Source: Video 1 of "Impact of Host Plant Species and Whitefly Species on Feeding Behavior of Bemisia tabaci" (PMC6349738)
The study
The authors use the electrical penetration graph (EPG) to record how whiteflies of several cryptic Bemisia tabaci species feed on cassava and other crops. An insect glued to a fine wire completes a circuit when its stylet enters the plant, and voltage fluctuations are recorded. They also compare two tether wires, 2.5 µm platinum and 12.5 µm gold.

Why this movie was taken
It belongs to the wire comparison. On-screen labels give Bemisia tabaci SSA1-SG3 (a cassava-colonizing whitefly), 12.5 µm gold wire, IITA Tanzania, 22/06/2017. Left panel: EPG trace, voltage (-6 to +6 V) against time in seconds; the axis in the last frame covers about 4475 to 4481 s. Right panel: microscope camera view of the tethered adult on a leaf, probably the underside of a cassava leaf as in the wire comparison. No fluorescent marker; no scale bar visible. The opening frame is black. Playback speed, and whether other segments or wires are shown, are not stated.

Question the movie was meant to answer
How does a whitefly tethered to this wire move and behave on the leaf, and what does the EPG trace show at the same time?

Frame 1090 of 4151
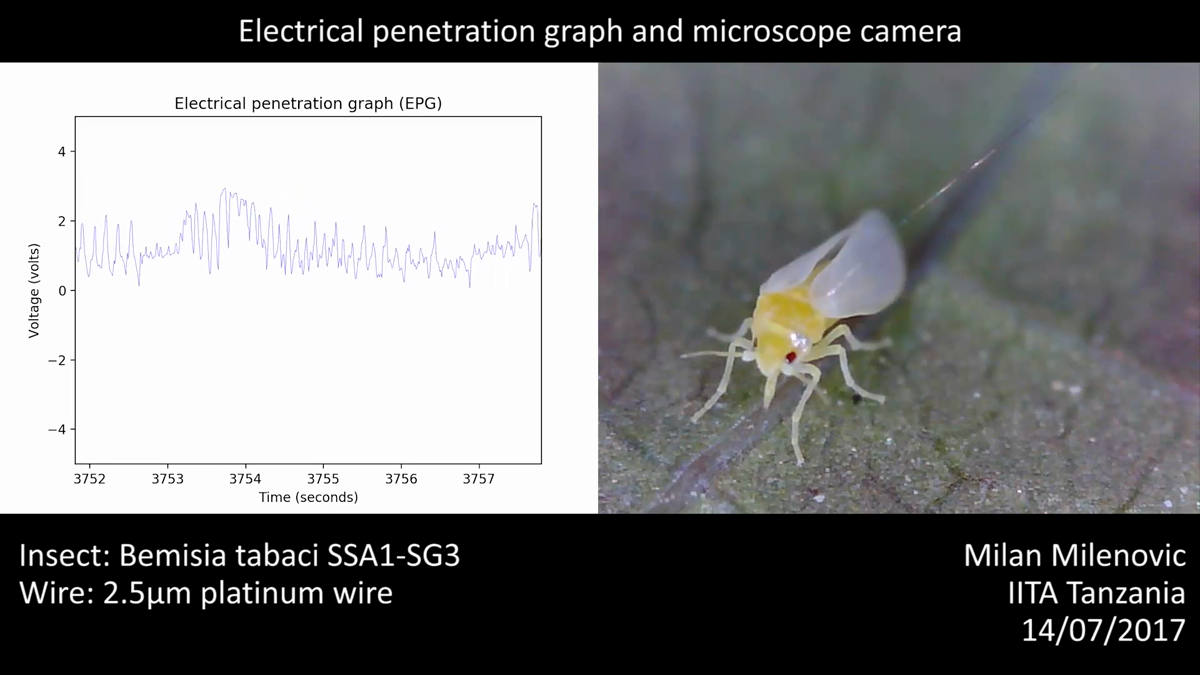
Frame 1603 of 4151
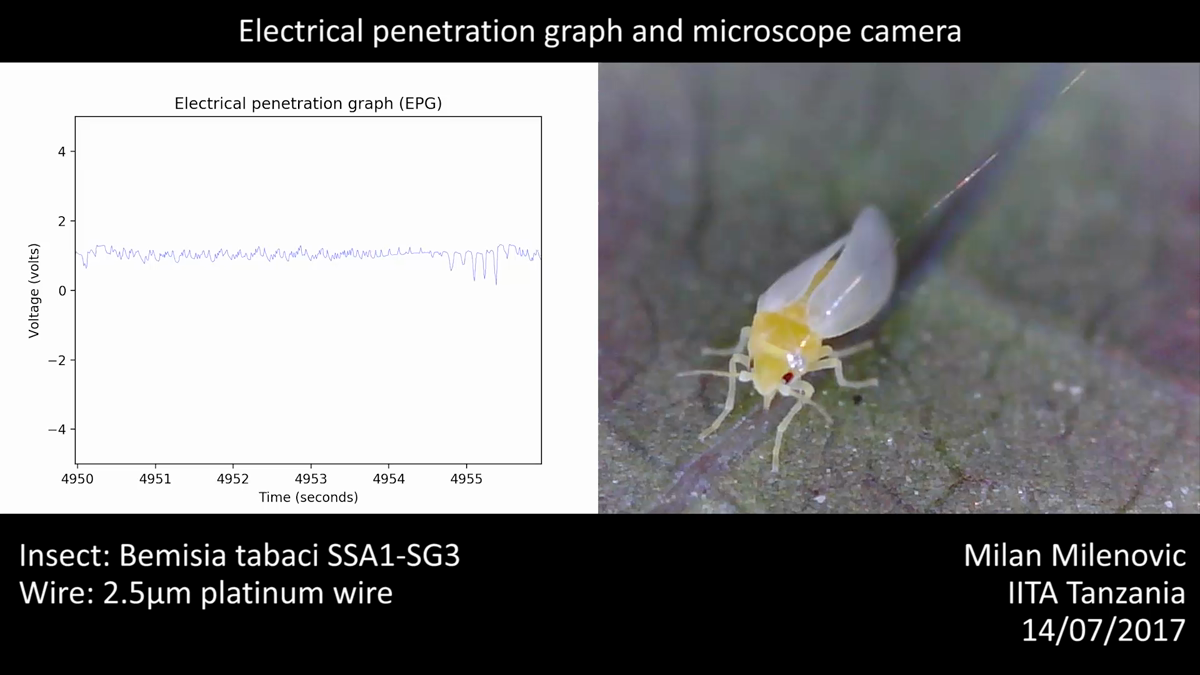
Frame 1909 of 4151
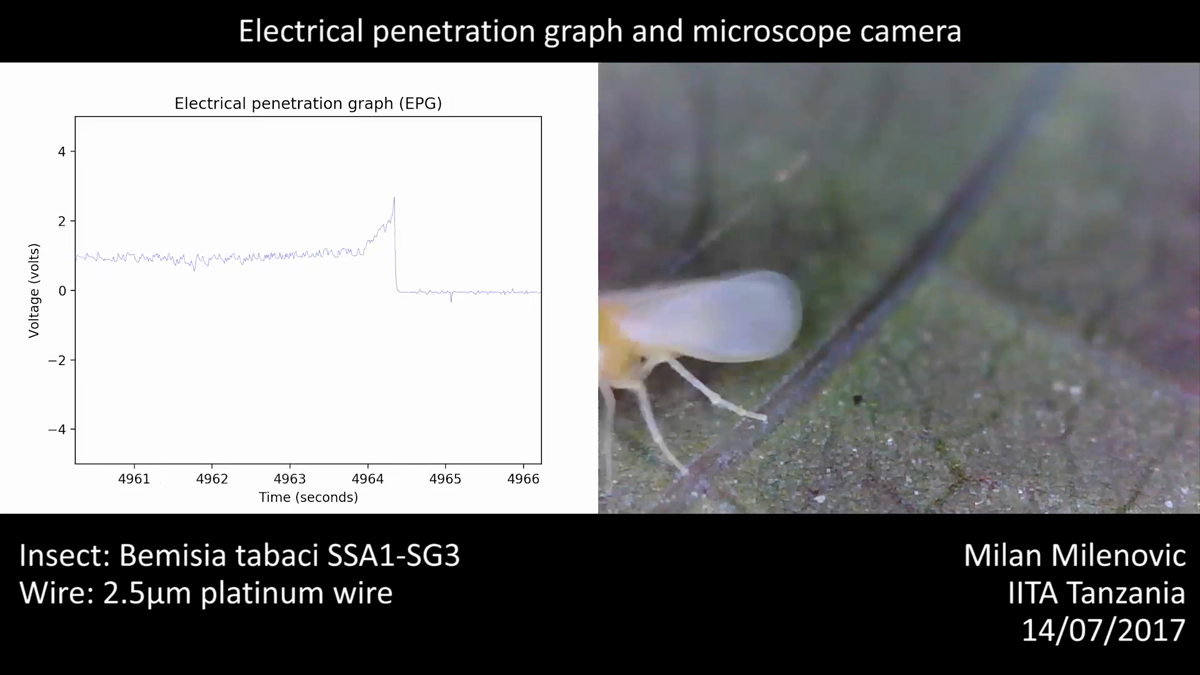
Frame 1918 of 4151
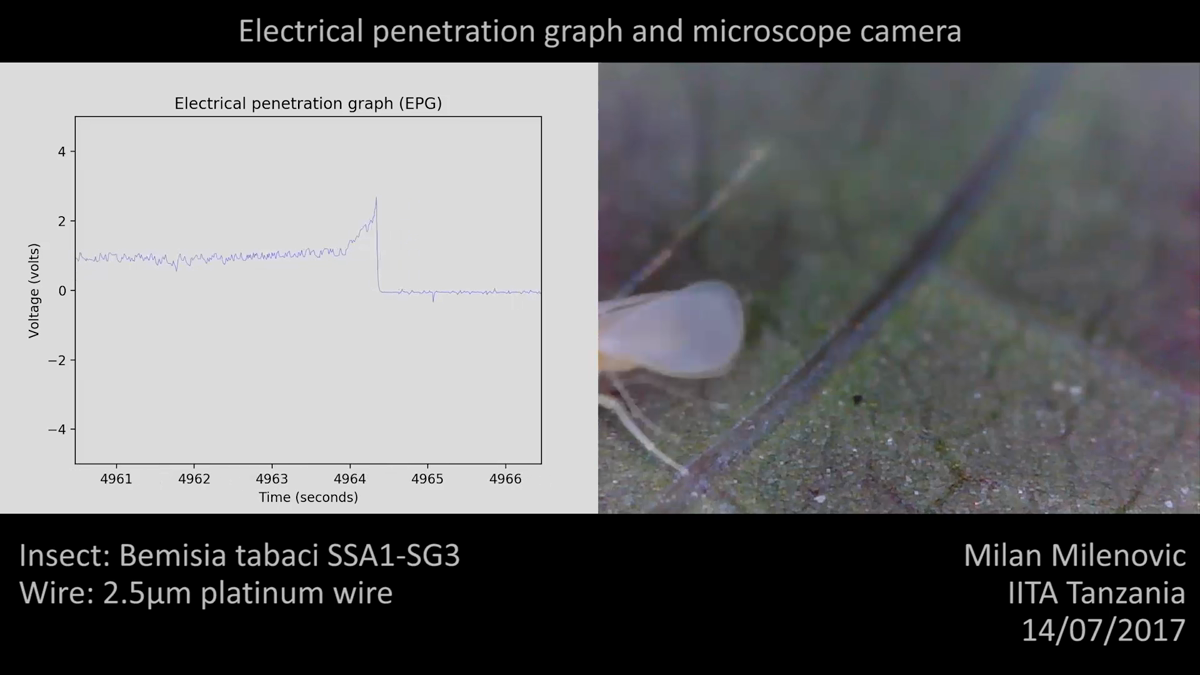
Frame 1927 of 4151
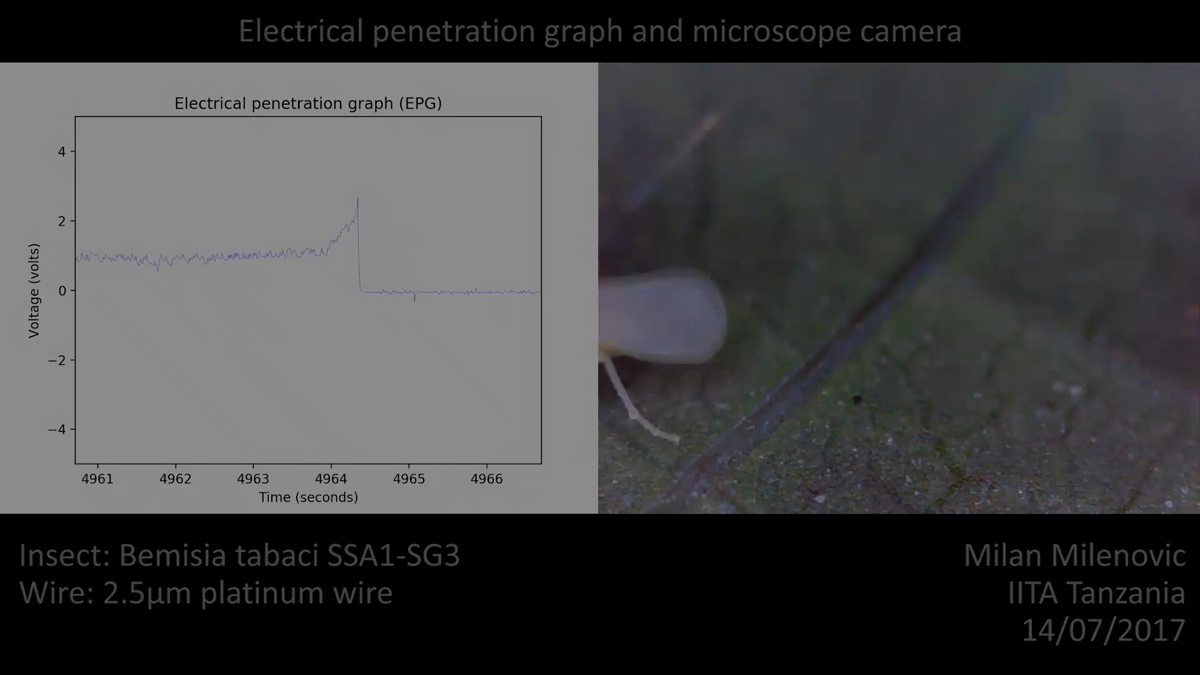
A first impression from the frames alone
A repeated several-second motif: quiet spikelets on a slow ramp, then a burst of downward dips. The frames show a similar order of events at widely separated times. Around 4076.8 to 4078.5 s, 4450.1 to 4452 s, 4953.5 to 4955.5 s and 4957.5 to 4960 s, irregular waves give way to a smooth, flat or slowly rising level carrying small upward spikelets. A burst of larger downward dips follows, and then irregular waves return. The last two dip bursts begin about 4.5 s apart, close to the spacing of the early large swells. In at least the third early cycle, a quieter stretch with small peaks (about 3752.7 to 3753.1 s) also comes before the swell with its dips. Inference: one motor programme, such as stylet advance, then a salivary pulse, then relaxation, may repeat throughout the probe while its electrical amplitude shrinks. The notes treat these as unrelated pathway waves.

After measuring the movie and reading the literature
Whitefly probing repeats a few-second electrical cycle
While one whitefly pushed its mouthparts through a leaf, its electrical trace repeatedly ran through a quiet ramp, a burst of sharp dips and then irregular waves, a cycle the source paper already prints as a normal probing waveform labelled sheath salivation.

A whitefly pushes hair-thin stylets between plant cells and lays down a sheath of setting saliva as it goes. The EPG reports this as voltage waves. The question was whether one long probe repeats a fixed sequence. The cause cannot be tested here: neither stylets nor saliva are visible, the raw recording is unavailable, and there is one insect per wire.

The sequence itself is seen. The middle of the platinum segment plays at about 100x, so the kept frames give 51 separate 6-second samples. Quiet stretches with small 8-9 Hz spikelets appear in 29 of 47 usable samples, and 31 of 33 slope upward. Taking one stretch per sample, a dip deeper than 0.4 V follows within a second in 24 of 25, and precedes in 7 of 22. The direction holds across settings, p between 5e-5 and 0.013.

Several results narrow this. Only 12 stretches show the full form, and 4 of 20 with both flanks visible go the other way, as does one real-time stretch. Starting from dips instead gave a weak result. The early large swells failed the quiet-stretch test, so joining them to this motif is by eye only. A high shoulder after the dips is common, 21 of 25, but also follows over half of other dips. Voltage shrinks only in the first minutes, and dip depth does not clearly fall. Spacing is loose, about 3.5 to over 5 seconds. Four cell punctures interrupt the probe. Ramps lengthen and flatten with time. The gold-wired insect lacks the order, 1 of 5 against 16 of 20, but its probes are short and the contrast weakens at other settings, so the wire cannot be blamed.

The pattern is ordinary. Figure 2, panel 2 of the source paper prints a cycle of about 4 seconds with rising shoulder, dip cluster, peak and irregular waves, captioned stylet pathway and sheath salivation; panel 3 prints a trough-plateau form. Figures 3 and 4 add nothing on it. The text read does not describe the order.

Repeated stylet movement and saliva secretion is therefore the best reading. Bulbous whitefly sheaths and aphid sheaths read as rhythmic saliva pulses agree, but which phase is advance, secretion or withdrawal stays inference. A 2001 study of whitefly pathway waveforms, known here only as a citation, may already address it.

Verdict: the order is confirmed in one probe, its motor-programme meaning is only partly supported, and the authors already plot it.

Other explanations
1. Chance order among irregular waves. For: the weak dip-first test and 4/20 reversed runs. Against: 24/25 v 7/22 with one run per sample. Probability about 0.03.
2. Repeated frames or digitising artefact. Against: samples are 23.3 s apart with non-overlapping time axes and differing detail. Below 0.01.
3. Contact change from body or wire movement. For: visible movement only as the probe ends. Against: camera motion uncorrelated with voltage (rho -0.08 and -0.10), though micrometre movement would escape this test, which covered only real-time stretches. About 0.04.
4. Partial stylet withdrawal and re-advance rather than saliva pulses. For: a 2001 whitefly study links pathway waveforms to advance and partial withdrawal, seen as a citation only. Not excluded; about 0.3 as main cause of the dips, and may coexist with secretion.
5. Specific to the thin wire. For: gold lacks the order (1/5 v 16/20). Against: one insect per wire, different date and leaf site, short gold probes, and result depends on flank length. Untestable here.

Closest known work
Nearest opened: PMC6349738 (source): Fig. 2(2)-(3) prints the same kind of cycle as waveform C. Left as new: only a count of the order within one probe (24/25 samples) and the lengthening, flattening ramps.
PMC11369500 (opened, passages): B. tabaci EPG; pathway treated as a phase; cites Jiang and Walker 2001 on pathway waveform characteristics correlated with stylet advancement and partial withdrawal. That study, not available and not read, may already cover the remainder.
PMC11598763 (opened, passages): B. tabaci on cassava, waveform C in its Fig. 1B-C (not seen); no cycle described.
PMC3634779 (opened, passages): bulbous B. tabaci sheaths in air, no EPG link.
PMC3462764 and PMC5156713 (opened, passages): aphid sheaths as droplet chains, rhythmic pulses; different insect.
PMC8130970 (opened, passages): adelgid pathway waves called mixed or irregular; no fixed order.
PMC8214339 (opened, passages): whitefly C as one category.
From memory only: aphid waveform B, 0.2-0.3 Hz, tied to sheath salivation.

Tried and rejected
Dip-first detector: unspecific, weak result. Shoulder as a defining element: 21/25 against 249/448 for other dips, only moderate. Early swells as the same motif: no quiet run detected. Progressive shrinking of the dips: not significant. Camera motion v voltage: no relation. Gold insect: no order, few events. A stable period could not be tested in 6-s samples. Searches for an open copy of the stylet-advancement work failed.

